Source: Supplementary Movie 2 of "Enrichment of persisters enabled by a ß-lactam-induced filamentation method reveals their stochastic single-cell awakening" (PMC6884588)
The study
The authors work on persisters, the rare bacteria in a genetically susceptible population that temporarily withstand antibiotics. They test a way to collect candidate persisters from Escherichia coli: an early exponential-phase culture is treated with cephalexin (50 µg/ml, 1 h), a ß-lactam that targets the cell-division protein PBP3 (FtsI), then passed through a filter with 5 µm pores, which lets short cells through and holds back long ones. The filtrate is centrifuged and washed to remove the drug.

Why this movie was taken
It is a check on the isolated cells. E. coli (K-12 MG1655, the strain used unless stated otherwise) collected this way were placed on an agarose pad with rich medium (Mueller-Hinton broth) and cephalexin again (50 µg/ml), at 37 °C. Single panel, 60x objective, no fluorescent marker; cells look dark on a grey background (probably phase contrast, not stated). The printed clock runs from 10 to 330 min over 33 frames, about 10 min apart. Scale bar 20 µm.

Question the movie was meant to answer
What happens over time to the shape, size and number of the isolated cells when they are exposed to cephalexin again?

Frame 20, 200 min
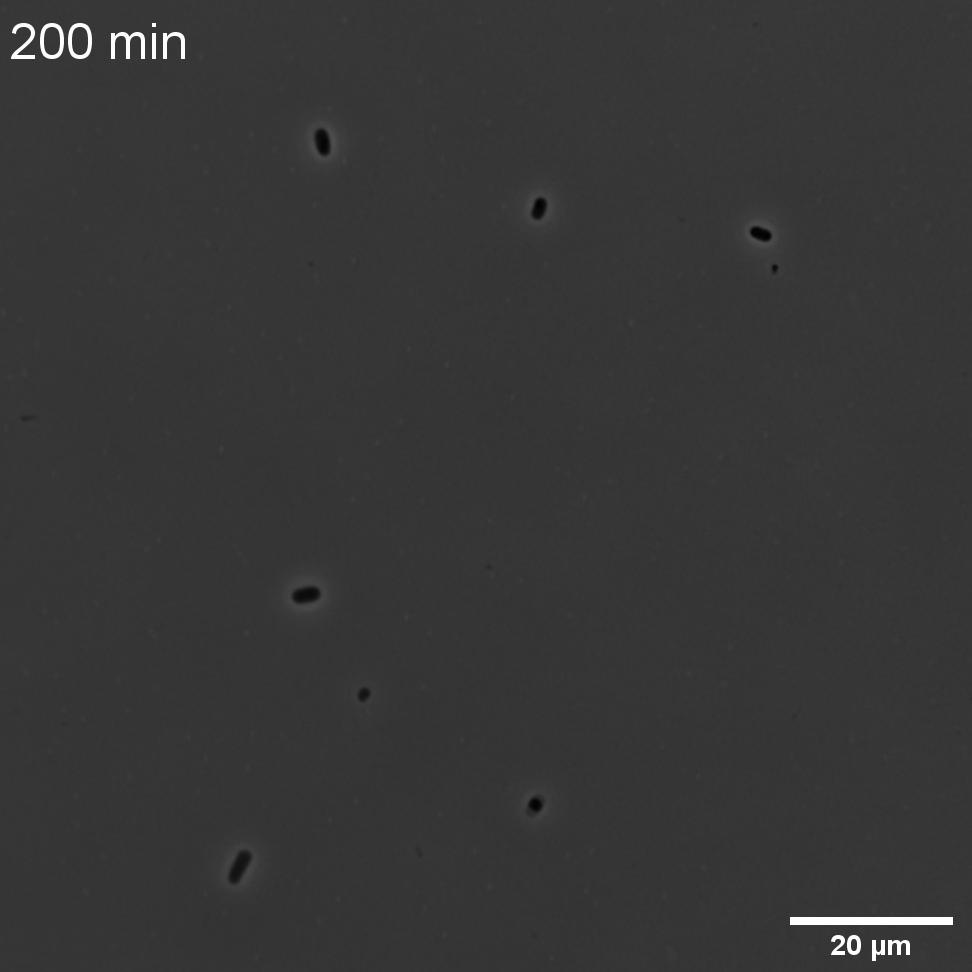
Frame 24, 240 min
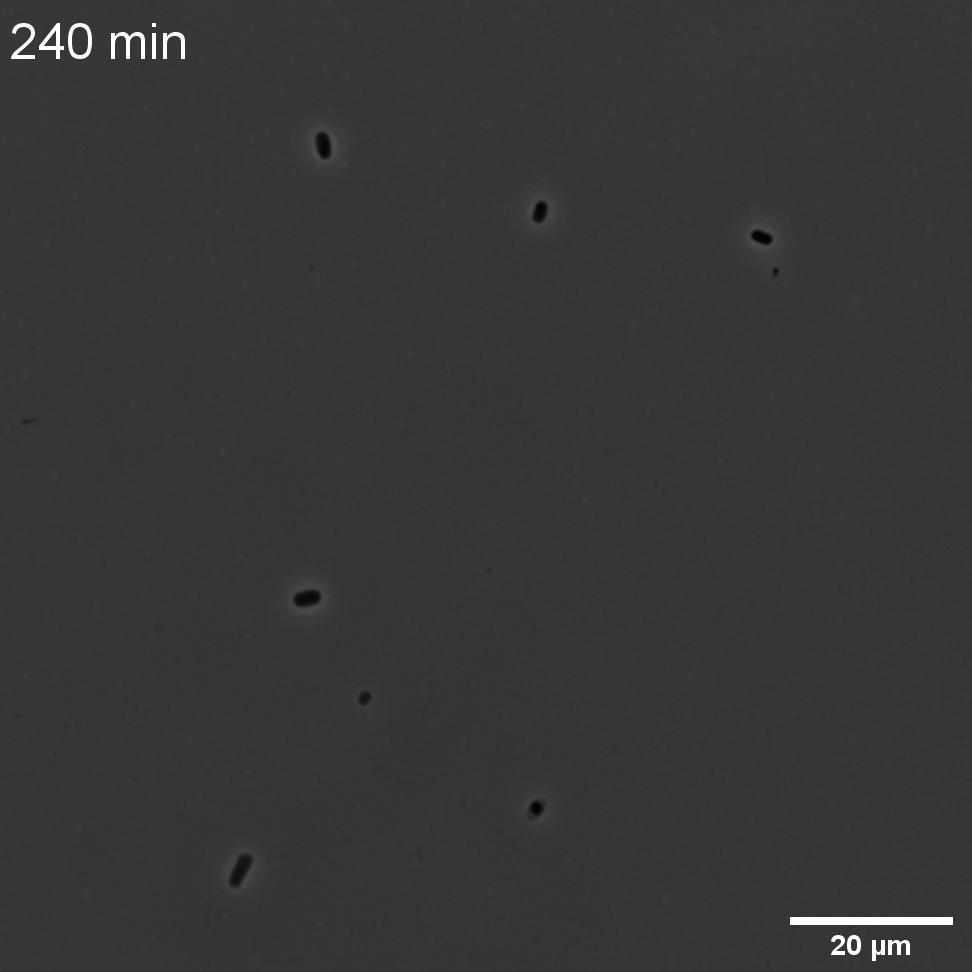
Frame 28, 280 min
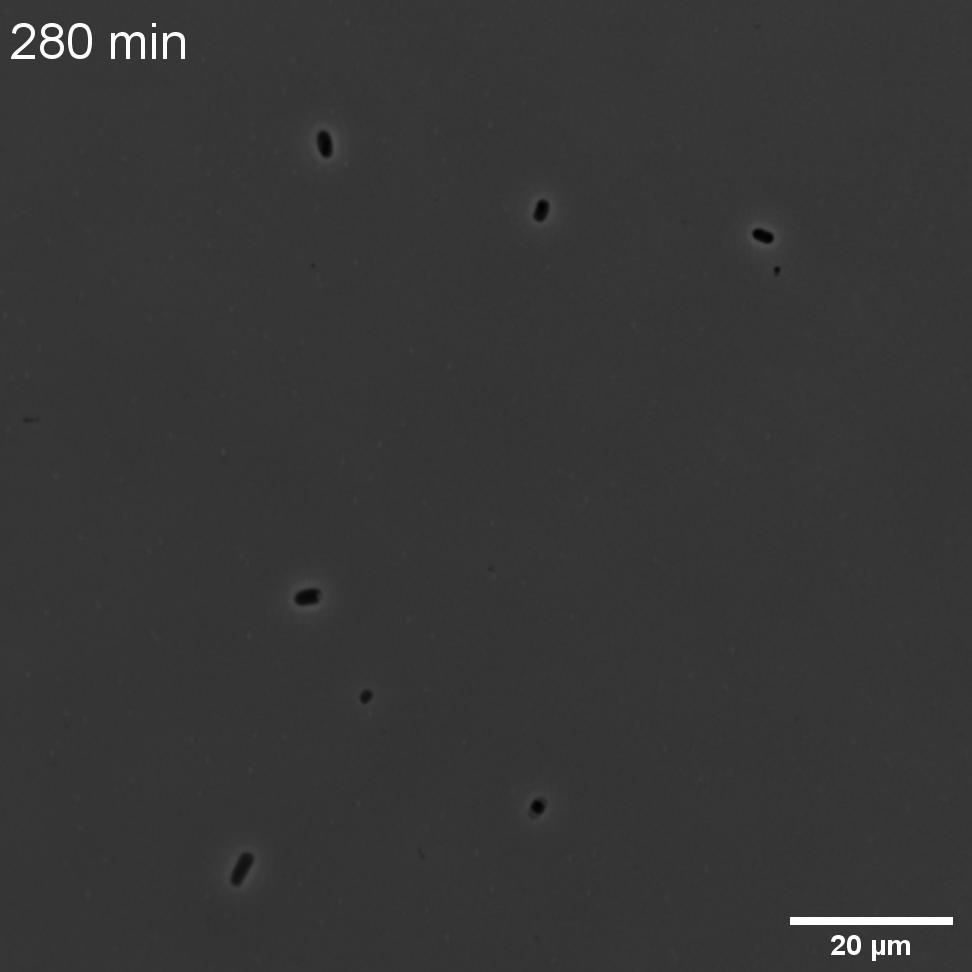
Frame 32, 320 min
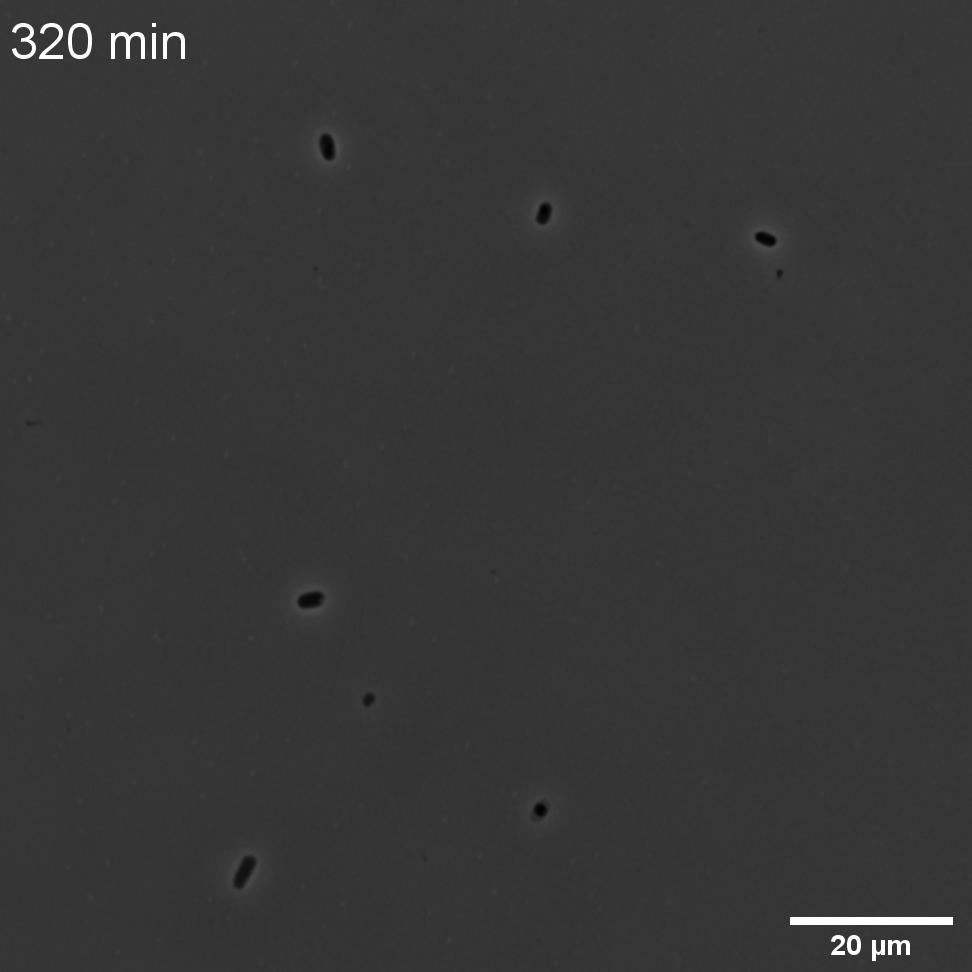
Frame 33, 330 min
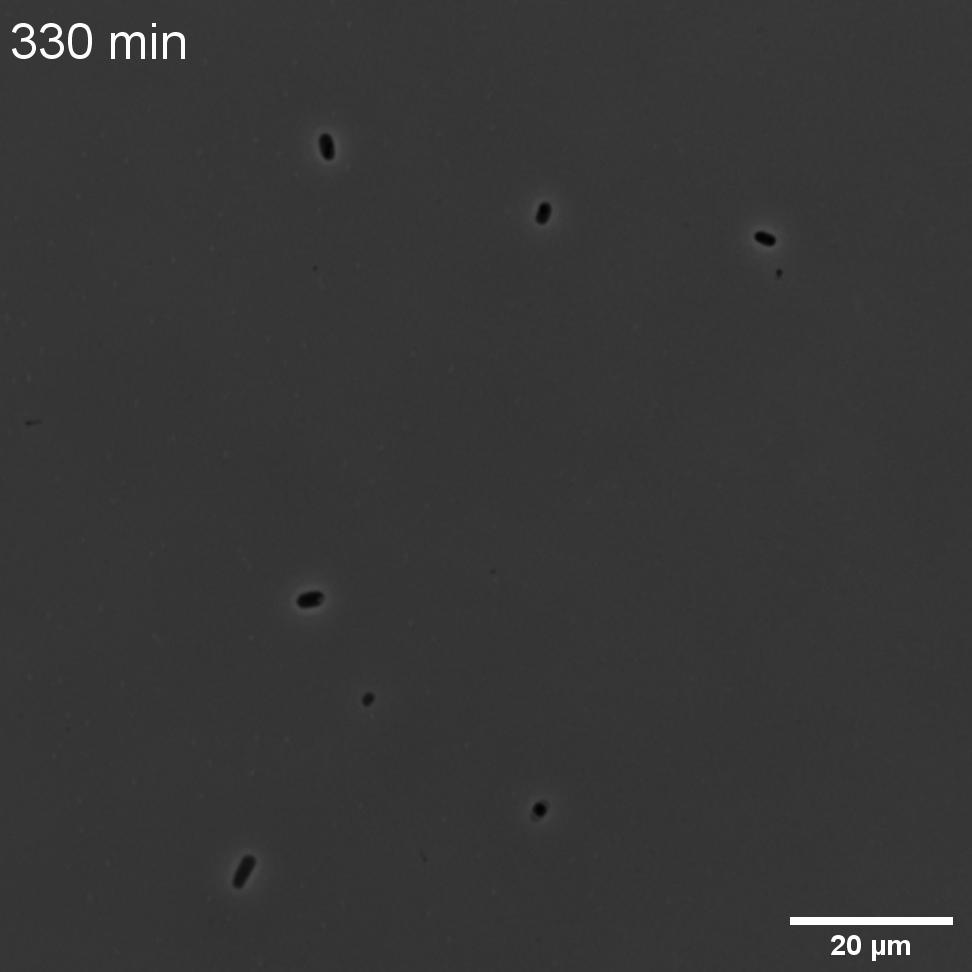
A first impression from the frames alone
Abrupt one-sided pale bay at a pole of an arrested rod after more than four hours of stability. Frames show: the pole is evenly dark at 270 min, notched at 280 min and palest at 290 min, with a dark flank still reaching the old pole. Overall length is about unchanged and the other rods show nothing similar. Established: retraction of the inner membrane from the wall (plasmolysis) can leave a polar bay, and typical cephalexin failure is instead a bulge near a blocked division site in a growing cell. Inference: a cell that looks inert can still undergo a sudden internal event, such as local loss of turgor, a periplasmic bay or vacuole, local loss of cytoplasm, or a refractile inclusion moving. The cause is not identified, and the background does not predict the event.

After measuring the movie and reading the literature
Resting bacterium suddenly gains, partly refills, polar gap
One of six apparently inert, drug-tolerant E. coli cells in this movie suddenly turned pale on one side of one tip after about four and a half hours, without bulging, and the pale patch partly darkened again over the next 40 minutes; why, and whether the cell survived, is unknown.

What is missing comes first: the movie has no membrane, cytoplasm or viability marker and ends at 330 min, so cause and fate cannot be tested, and the event is one cell of six.

In this movie a handful of short E. coli, collected because they ignored cephalexin, sit on rich medium with the drug for over five hours. The paper uses it to show that most such cells remain unaffected. By size and shape they do. One of the six does something else.

At 270 min it is evenly dark. At 280 min one side of its right pole is pale, and at 290 min the dark contents have withdrawn about 0.6 um along the axis while the opposite pole stays put and the upper flank is nearly unchanged. Brightening inside the cell jumps from under 3 grey levels to 30 and 37; the other six tracked objects stay at or below about 6. Frame 7 shows true defocus, which brightens every object, so focus is not the cause.

The bay then partly closes: brightening falls to 21-23 levels and the axial edge returns to within 1 px of its old place by 320-330 min. Recovery stalls, the last frame being slightly worse than the one before. The rod also shortened by 5.6% before the event, but the smallest cell shortened by 4-5% without a bay, so this is not a specific forerunner.

The likeliest reading, an inference, is plasmolysis-like retraction: the cytoplasm pulls away from the wall at one pole, and the space later partly refills. Poles are where this happens after osmotic shock. On the axis a faint step marks the old outline, though on the bay side it is barely visible, so a local leak remains possible. A gradual protein aggregate fits the timing poorly, and the usual cephalexin bulge is not seen.

Neither other movie repeats it. Three filament tips in Movie 1, picked by eye, grow pale polar caps from about 430 min, steadily and without reversal. Five or six non-growing cells in drug-free Movie 3, sampled every third frame, show none. No other movie has the same condition.

The paper does not report it in the text I read. Fig. 2b shows this field at 300 min, during the bay, too small to see it. Polar plasmolysis is established; what is left is one instance without an imposed shock in a drug-tolerant resting cell, partly reversing. A possibly closer paper on starvation-induced cytoplasmic shrinkage could not be opened. It is a real but ordinary-looking event, and a modest caution that size alone did not reveal it.

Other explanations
Local leak or partial lysis with loss of contents: about 20%. For: loss of density, little visible shell on the bay side. Against: mid-cell and left pole do not fade, unlike the ghosts in Movies 1 and 3; the bay partly refills. May coexist with retraction. || Polar phase-bright inclusion or protein aggregate: about 15%. For: such bodies occur in dormant E. coli. Against: they develop gradually; this is near full size within 10 min, is open to the cell edge, and then shrinks. || Bulge or vesicle over the pole: about 5%. Against: nothing beyond the old outline. || Focus, tilt, drift or display artefact: about 5%. Against: other cells flat in the same frames, reference drift scatter at or below 0.06 px, six consecutive frames, defocus control in frame 7. A small tilt of this one cell cannot be formally excluded but would not be expected to hollow one side of one pole.

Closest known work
Nearest that I opened: PMC3325977 (passages), E. coli after sucrose shock, inner membrane separating from the wall mainly at the poles. Same geometry; differs in an imposed shock given to all cells. Left as new: one instance without an imposed shock, in a non-growing cephalexin-tolerant cell, with partial reversal. Others: PMC8055701 (passages), phase-light regions and cytoplasmic condensation under kanamycin and ciprofloxacin, in no ampicillin-treated cells; similar look, different drugs and growing cells. PMC8372035 (passages), cephalexin bulging and explosive lysis; no bulge here. PMC8406143 (passages), gradual phase-bright aggregates in dormant cells. PMC8386018 (passages), tip plasmolysis in mlaE nlpI mutants by electron microscopy. PMC9728487 (passages), discusses plasmolysis in starvation and cites Shi et al. 2021, 'Starvation induces shrinkage of the bacterial cytoplasm' (PMC8214708), by title possibly closer than any of these; it could not be opened, so novelty against it is unchecked.

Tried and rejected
Defocus, drift (other cells flat, frame 7 as positive control); whole-cell lysis (rest of cell stays dark); bulge (nothing beyond old outline). Prior shortening as a specific forerunner: weakened, because cell F also shortened without a bay. Mid-cell darkening as proof of condensation: dropped, too small. First automated search of Movie 3: discarded, global alignment was off and values reflect misregistration; replaced by per-cell back-tracking, which lost or mis-tracked some objects and included a filament and growing cells.

